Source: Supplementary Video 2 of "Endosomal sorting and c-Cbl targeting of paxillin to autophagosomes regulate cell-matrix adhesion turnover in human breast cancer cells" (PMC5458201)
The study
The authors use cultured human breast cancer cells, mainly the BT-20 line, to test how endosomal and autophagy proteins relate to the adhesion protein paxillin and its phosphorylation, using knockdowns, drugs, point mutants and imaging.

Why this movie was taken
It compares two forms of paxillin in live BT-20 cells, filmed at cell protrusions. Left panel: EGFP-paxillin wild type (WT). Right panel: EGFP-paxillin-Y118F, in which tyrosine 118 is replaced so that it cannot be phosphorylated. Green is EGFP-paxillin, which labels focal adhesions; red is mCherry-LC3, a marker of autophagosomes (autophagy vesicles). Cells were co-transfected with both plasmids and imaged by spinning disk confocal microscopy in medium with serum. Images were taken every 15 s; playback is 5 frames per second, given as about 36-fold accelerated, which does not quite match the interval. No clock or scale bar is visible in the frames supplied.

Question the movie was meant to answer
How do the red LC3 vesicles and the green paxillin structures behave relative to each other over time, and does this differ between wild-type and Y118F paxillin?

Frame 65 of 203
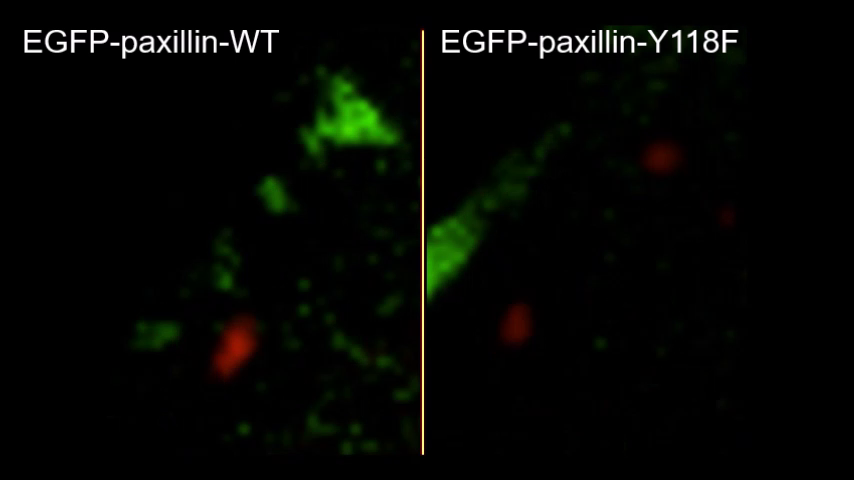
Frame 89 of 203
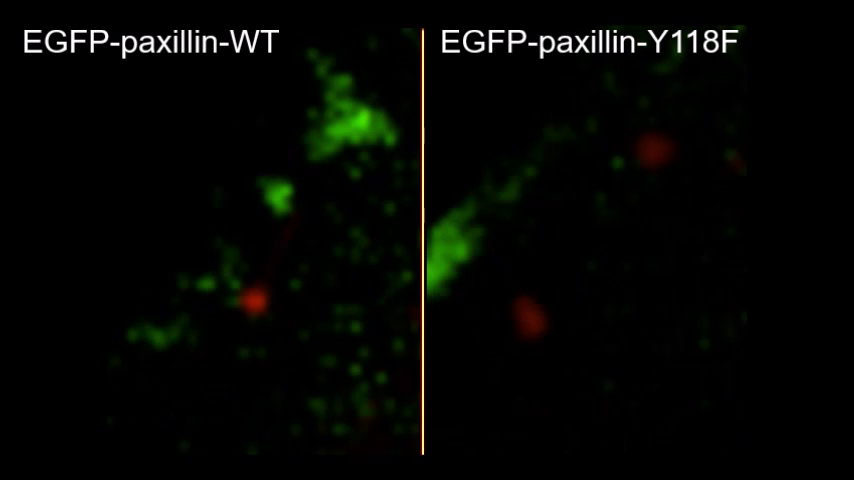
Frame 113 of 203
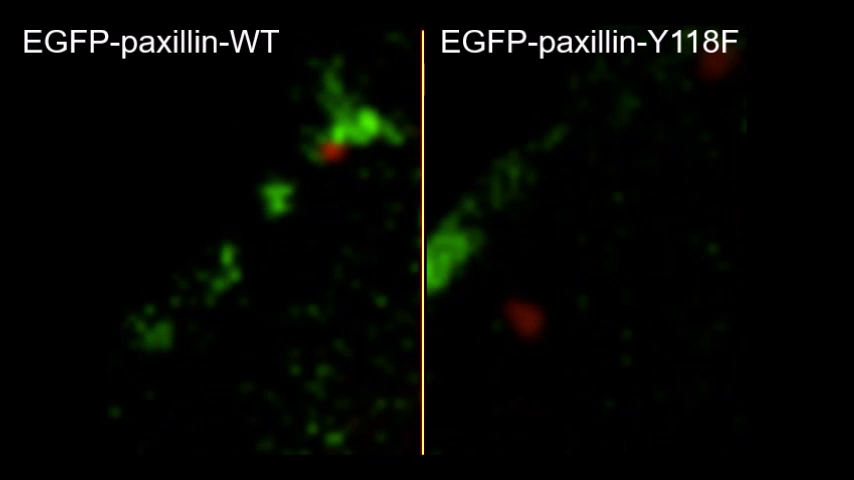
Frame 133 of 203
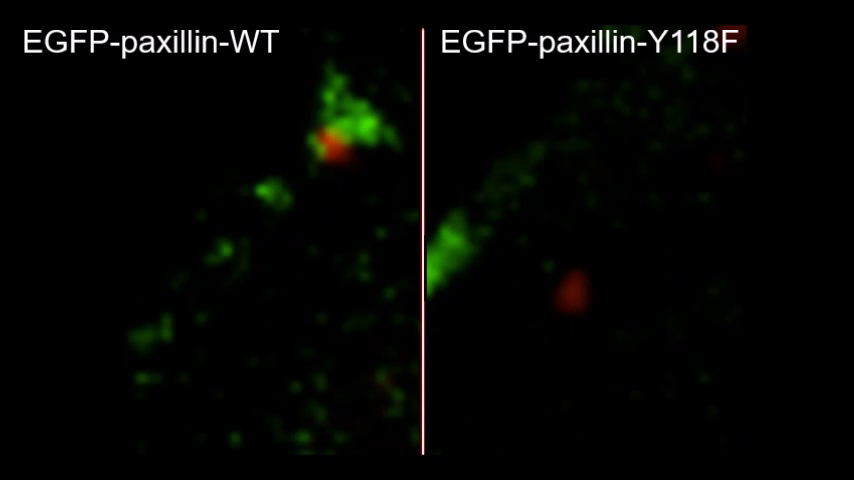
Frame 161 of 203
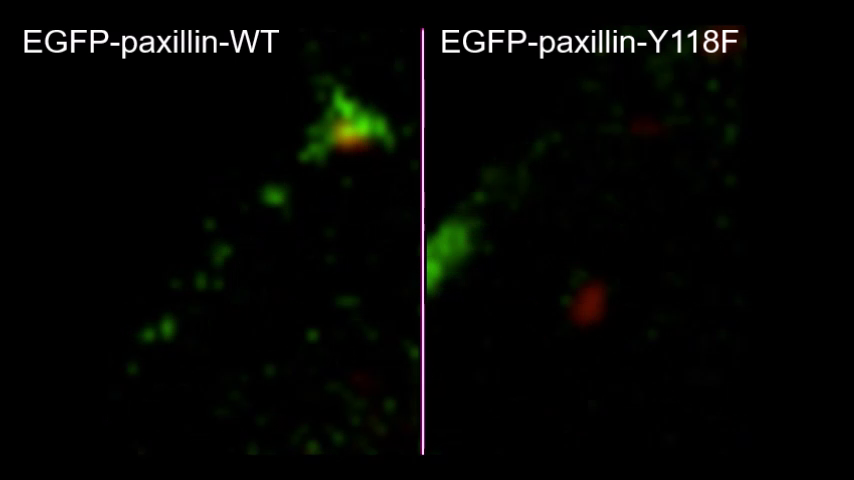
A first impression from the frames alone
An LC3 thread points to the docking site before a long directed run, followed by an abrupt stop. Seen: at 89 a thin LC3 thread leaves the vesicle, passes the inner side of the middle adhesion and points close to the place on the largest adhesion where LC3 sits at 113. The vesicle's steps are about one vesicle width at first, lengthen by 89, reach several widths between 89 and 113, and fall to well under one width by 133. Inference: the thread could be membrane drawn along a microtubule that ends at the adhesion, giving directed delivery and capture. Caveats: the transit is unresolved, identity is assumed, and motion blur could produce a thread.

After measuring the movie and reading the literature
Faint LC3 thread before vesicle reaches an adhesion
In one filmed breast cancer cell, an LC3 (autophagy) vesicle shows a faint narrow thread aimed at the adhesion where LC3 is seen in the next image, but the only other thread on that vesicle did not point along its next step, so guided delivery is untested.

What cannot be tested here comes first. There is no microtubule marker, the transit falls between two images, and the text passages found give no exposure or z-projection for this movie. So guided delivery and capture stay inference. The one test of prediction that could be run came out 1 of 2.

Autophagy can dismantle focal adhesions, yet a review says it is unknown whether the autophagic membrane forms at the adhesion or is brought there. The first reader saw a hint of delivery: an LC3 vesicle with a thread pointing to where LC3 next appears.

The hint is in the pixels, once. The movie has nine distinct images and the event spans three. At frame 89, after removing the green display colour, a continuous thread leaves the vesicle at 64 deg and fades about 100 px away beside the middle adhesion. LC3 next sits 169 px away at 62 deg, on the edge of the largest adhesion. The steps are 26, 28, 51, 169, then 6 px for a vesicle 21 px wide. LC3 stays for three images, shifting 18 px, and is away by 185.

The thread is probably a thin LC3 structure (about 65%). Its narrow width alone does not exclude motion blur, since clipping of faint signal can narrow a smear. But a clipped smear should be wider where brighter, and the thread is the reverse.

Prediction is weaker. A second beaded thread on the same vesicle at 17 misses the next step by 46 deg; it fits only the displacement over two images, a lag chosen afterwards. Persistence from the previous step predicts the long run within 5 deg, so the thread adds little. A long step followed by a pause is not special to adhesions: the lower Y118F vesicle steps 44-74 px and pauses for 5-16 px away from its adhesion, though none of its steps approaches 169 px. Identity is uncertain, as LC3 flux falls and rises 2.5-fold.

The source paper reports LC3 arrival, not the thread. Figure 6C appears to show the frame-89 picture twice, as 15 and 30 s, and omits images 65, 113 and 161, so speeds should not be quoted. Nearest known: secretory carriers using direct tracks to adhesions.

So this is one confirmed event of a familiar kind in one cell. What would decide it is imaging of LC3, paxillin and microtubules at 1 s or faster, scoring every thread against the next heading and against persistence.

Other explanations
1. Motion blur or projection of z-planes while the vesicle left (about 20%). For: thread lies on the later path; the Fig 6D legend mentions confocal z-planes; clipping by 15-20 grey levels can narrow a smeared vesicle to 9-14 px, so width alone does not exclude it. Against: width-brightness relation is the reverse of that simulation; beading; round bright vesicle; thread at 17 off the next step.
2. Separate small LC3 particle or chance alignment (about 15%). For: swellings far along both threads. Against: continuity with the vesicle.
3. A different vesicle at the adhesion (about 35%, compatible with the others). For: flux changes of 2.5-fold; a bright WT object appears between 1 and 17; the upper Y118F vesicle vanishes between 89 and 113. Against: no other bright WT vesicle at 89, none left behind at 113.
4. Persistence and ordinary stop-go movement without targeting (about 60% sufficient for heading and stop). For: previous step 68 deg, elongation at 65 62 deg, next step 62 deg; lower Y118F vesicle mixes steps of 44-74 px with pauses of 5-16 px away from the adhesion, including 5 px in the same 89-113 interval. Against: no Y118F step approaches 169 px; turns are often large (27 to 94 deg before 65 and 28 to 95 deg after 113 in WT).
5. Green bleed or compression: rejected; green is 0 in the thread and it is present in all held copies.

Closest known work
Nearest opened: PMC6605799: post-Golgi carriers take direct, re-used tracks to focal adhesions, co-occurring with microtubules. Same: directed vesicle tracks to adhesions. Differs: secretory cargo, not LC3. Left as new: only a single LC3 thread ahead of arrival.
PMC5458201 (source, opened): same event and LC3 arrival; thread and step pattern not described.
PMC8689057 (opened): review; unknown whether autophagosomal membrane forms at adhesions or is transported there, motor transport suggested.
PMC6697732 (opened): autolysosome tubules in starved cells; no adhesions in the passages read.
PMC5703610 (opened): autophagosomes near internalised collagen and paxillin; no thread in the passages read.
PMC12077462 (opened): autophagic vesicles sent to the periphery, KIF5A involved; abstract refers to secretion at focal adhesions.
PMC5632962 (abstract only): dynamic LC3-labelled tubules in infected cells. PMC2647799 (abstract only): KIF5B loss clusters autophagosomes in cancer cells.

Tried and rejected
Green bleed or compression as cause: rejected. Thread as predictor of the next heading: 1 of 2. Vesicle long axis as predictor: agrees at 65 (62 vs 68 deg), fails at 17 (99 vs 134), 41 (65 vs 40), 113 (3 vs 89), 133 (126 vs 27) and 161 (147 vs -69). Width alone as proof against blur: dropped, because clipping can narrow a smear. Speed in micrometres: not used, bar scaling rough and time base inconsistent. Pixel comparison of the 15 and 30 s panels: not possible, the figure could only be viewed. One script gave no output, rerun as a check.

